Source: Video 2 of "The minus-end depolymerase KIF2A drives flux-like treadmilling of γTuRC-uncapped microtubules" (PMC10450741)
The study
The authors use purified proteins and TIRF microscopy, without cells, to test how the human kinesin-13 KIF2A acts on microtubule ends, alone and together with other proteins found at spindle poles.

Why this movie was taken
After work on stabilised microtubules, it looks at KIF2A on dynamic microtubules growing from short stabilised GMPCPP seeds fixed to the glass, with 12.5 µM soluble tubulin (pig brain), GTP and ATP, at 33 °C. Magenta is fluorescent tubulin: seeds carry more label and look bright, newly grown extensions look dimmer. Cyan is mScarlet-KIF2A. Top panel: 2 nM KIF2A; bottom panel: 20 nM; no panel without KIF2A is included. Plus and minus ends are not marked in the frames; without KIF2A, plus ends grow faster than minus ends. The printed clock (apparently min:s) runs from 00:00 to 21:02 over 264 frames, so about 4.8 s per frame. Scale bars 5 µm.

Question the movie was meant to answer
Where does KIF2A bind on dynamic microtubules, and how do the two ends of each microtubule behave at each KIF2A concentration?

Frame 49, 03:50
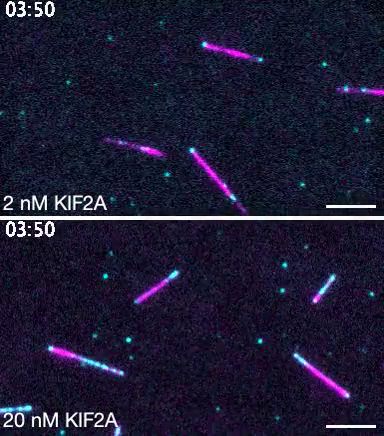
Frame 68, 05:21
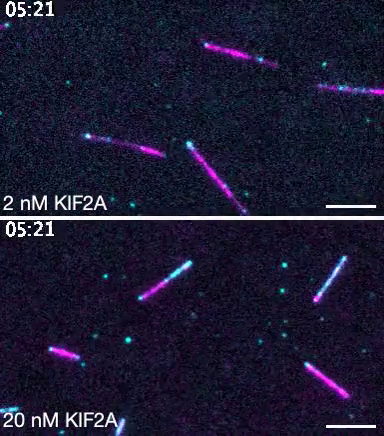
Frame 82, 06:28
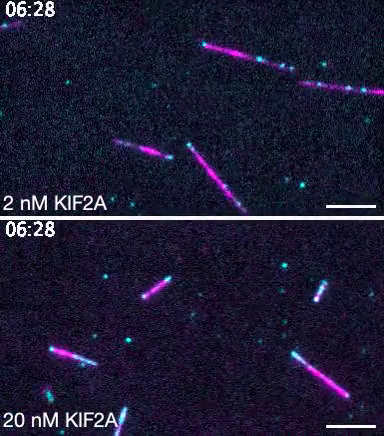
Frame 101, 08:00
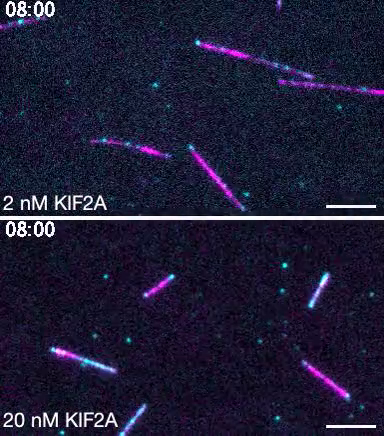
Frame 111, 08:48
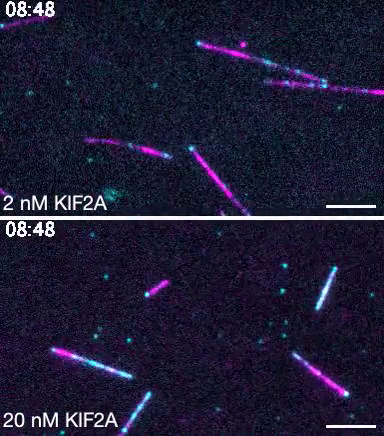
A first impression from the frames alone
KIF2A trims stabilised GMPCPP seed in bouts with lags and pauses, although its end spot stays occupied. Seen: the inferred minus ends of three seeds move inward by roughly 2.0, 1.7 and 2.9 µm over the movie. The upper seed holds until about 03:50, retreats until about 11:30 and nearly stops. The lower-right holds until about 08:00, loses about 0.3 µm/min, pauses around 12:19-13:26 and resumes more slowly. The left retreats slowly from about 05:21. Glass-fixed spots barely move, so drift does not explain this. Known: GMPCPP lattice does not collapse spontaneously, and kinesin-13s can depolymerise it. Unexplained: a diffraction-limited KIF2A spot is present through fast, slow and paused phases, so visible occupancy does not set the rate. Inference: end structure (ragged protofilaments, lattice joints), inactive motor retained at the end, or variable delivery of motor from the growing coated extension could gate removal.

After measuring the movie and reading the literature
KIF2A sits at seed ends before trimming starts
On three stabilised microtubules tracked in one movie, an enzyme that dismantles microtubules was usually visible at one end for about 4 to 8 minutes with almost no shortening before trimming sped up, abruptly in two of them, and its brightness there did not clearly predict the speed.

The decisive tests of mechanism (ATPase-dead motor, end structure, anchor density) cannot be run on these movies, so only the behaviour is established, on few ends.

KIF2A is a kinesin-13 that removes tubulin from minus ends. In the 20 nM panel three of three tracked stabilised seeds retreat unevenly, by about 2.1, 1.6 and 2.8 µm, with KIF2A spot and tubulin edge agreeing after drift correction. All three begin at no more than 0.018 µm/min. Two of three then switch abruptly: the lower-right after 7.8 min to 0.37 µm/min, the upper after 3.7 min to 0.33, later nearly stopping. The left creeps, then has a 1.5-min burst. The lower-right 'pause' near 12:19 is mainly a slowing. A fourth seed was not tracked.

KIF2A signal at these ends is nearly always above background, but in 8-28% of frames it is under twice the lattice level, and the untracked seed lacks a visible spot in frame 17. The spot is 8-28% brighter in fast phases than in the lag, for a 16- to 20-fold difference in rate. Minute-by-minute brightness does not significantly predict rate, but two of three fast/lag ratios exclude 1, and clipping and unstable references limit the measurement. Brightness is a poor predictor here; it is not shown to be irrelevant.

In Video 1, without growing extensions, 4 of 10 tracked ends pause and resume by a post hoc rule, 3 do not, 2 are unreliable, and 1 stalls while its spot dims. Seed 6 roughly doubles in brightness on resuming; seeds 3 and 5 are dimmer when fast. In Video 3, 1 of 2 tracked seeds holds 12-13 min with a full-strength spot. Delivery from a coated extension is therefore not required for pauses.

The best explanation is ordinary and inferred: the state of a multi-protofilament end, or its surface anchors, gates removal while partly unproductive motor stays bound. KIF2A does accumulate at minus ends in ADP, and the Discussion proposes bound structures that slow loss. Tubulin thinning before onset was absent in the clearest case, and no anchor release was detected.

The paper partly contains it. Fig. 2B at 20 nM appears to be the lower-right seed and shows the eight-minute hold, uncommented in the passages read; seed speeds were single-line averages. Its stated heterogeneity concerns GDP ends whose fast phases lack KIF2A. The nearest other work opened reports seconds-long interruptions from GMPCPP islands and MCAK data in which end residence and rate fall together. What remains new is a small kinetic description of a few seeds.

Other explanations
(1) Biotin-NeutrAvidin anchors holding the end (about 20%): seeds contain 18% biotin-tubulin. For: long holds at fixed points. Against: LR lateral jitter is unchanged at onset (0.17-0.22 px), an insensitive test. (2) Amount of active motor sets the rate, seen poorly because of clipping, illumination change and inactive motor (about 12%). For: weak positive coupling in 3 of 3 seeds, V1 seeds 6 and 12. Against: V1 seeds 3 and 5; small brightness change for a large rate change. (3) Delivery of motor from the coated extension (about 5%). For: rate correlates with coated length in left (0.46) and LR (0.51), and with total cyan (0.38, 0.63). Against: upper -0.06 and -0.05; all trend in time; pauses without extensions in Video 1. (4) Loss offset by tubulin re-addition (about 4%): cannot explain Video 1 if no tubulin is present, and its legend mentions none. (5) Overlapping or bundled seeds (about 6%): not excluded. (6) Drift, focus or display artefact for the motion (about 3%): two channels agree after glass-spot correction.

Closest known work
Nearest: PMC10450741 (source, opened). Same protein and, by inference, the same microtubule with the hold plotted; heterogeneity is stated only for GDP ends. Left as new: the measured hold-then-trim phases on GMPCPP seeds and the weak relation of spot brightness to rate, in 3 seeds here plus some in Videos 1 and 3. PMC7423891 (opened by keyword): interruptions of depolymerization from GMPCPP islands, about 7.8 s at 40% GMPCPP; lattice-gated pauses, but seconds long and on mixed lattices. PMC5090061 (opened by keyword): MCAK end residence about 2 s and 2.12 ± 0.17 µm/min on GMPCPP microtubules, mutants lower in both; this argues that end residence and rate go together on average; no pauses in the passages returned. Openings only: PMC8713758, PMC5576077, PMC6035175, PMC5916938. Older MCAK papers cited by the source (Helenius 2006, Hunter 2003) were not opened. No report of occupied, lagging ends was found in 9 searches.

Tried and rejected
Drift as cause (rejected). Constant-rate retreat (rejected in 3 of 3). Intensity quantitatively predicting rate (not supported; weak coupling not excluded). Coated-extension length as driver (2 of 3 correlate, 1 does not; unnecessary in Video 1). Tip thinning before onset (absent in LR, mild in two). Anchor loss seen as jitter (no change). Plus-end catastrophe as trigger: LR onset follows one by under 0.5 min, but earlier ones did nothing and upper starts during regrowth. Not run: spot-based fits of every Video 1 seed, a simulated trimming null, photobleach or clipping correction of spot intensity. Not possible here: ATPase-dead KIF2A, annealed versus sheared seeds, anchor density. Not used: late Video 1 edge jumps and Video 3 kymographs crossed by arrows or other microtubules.

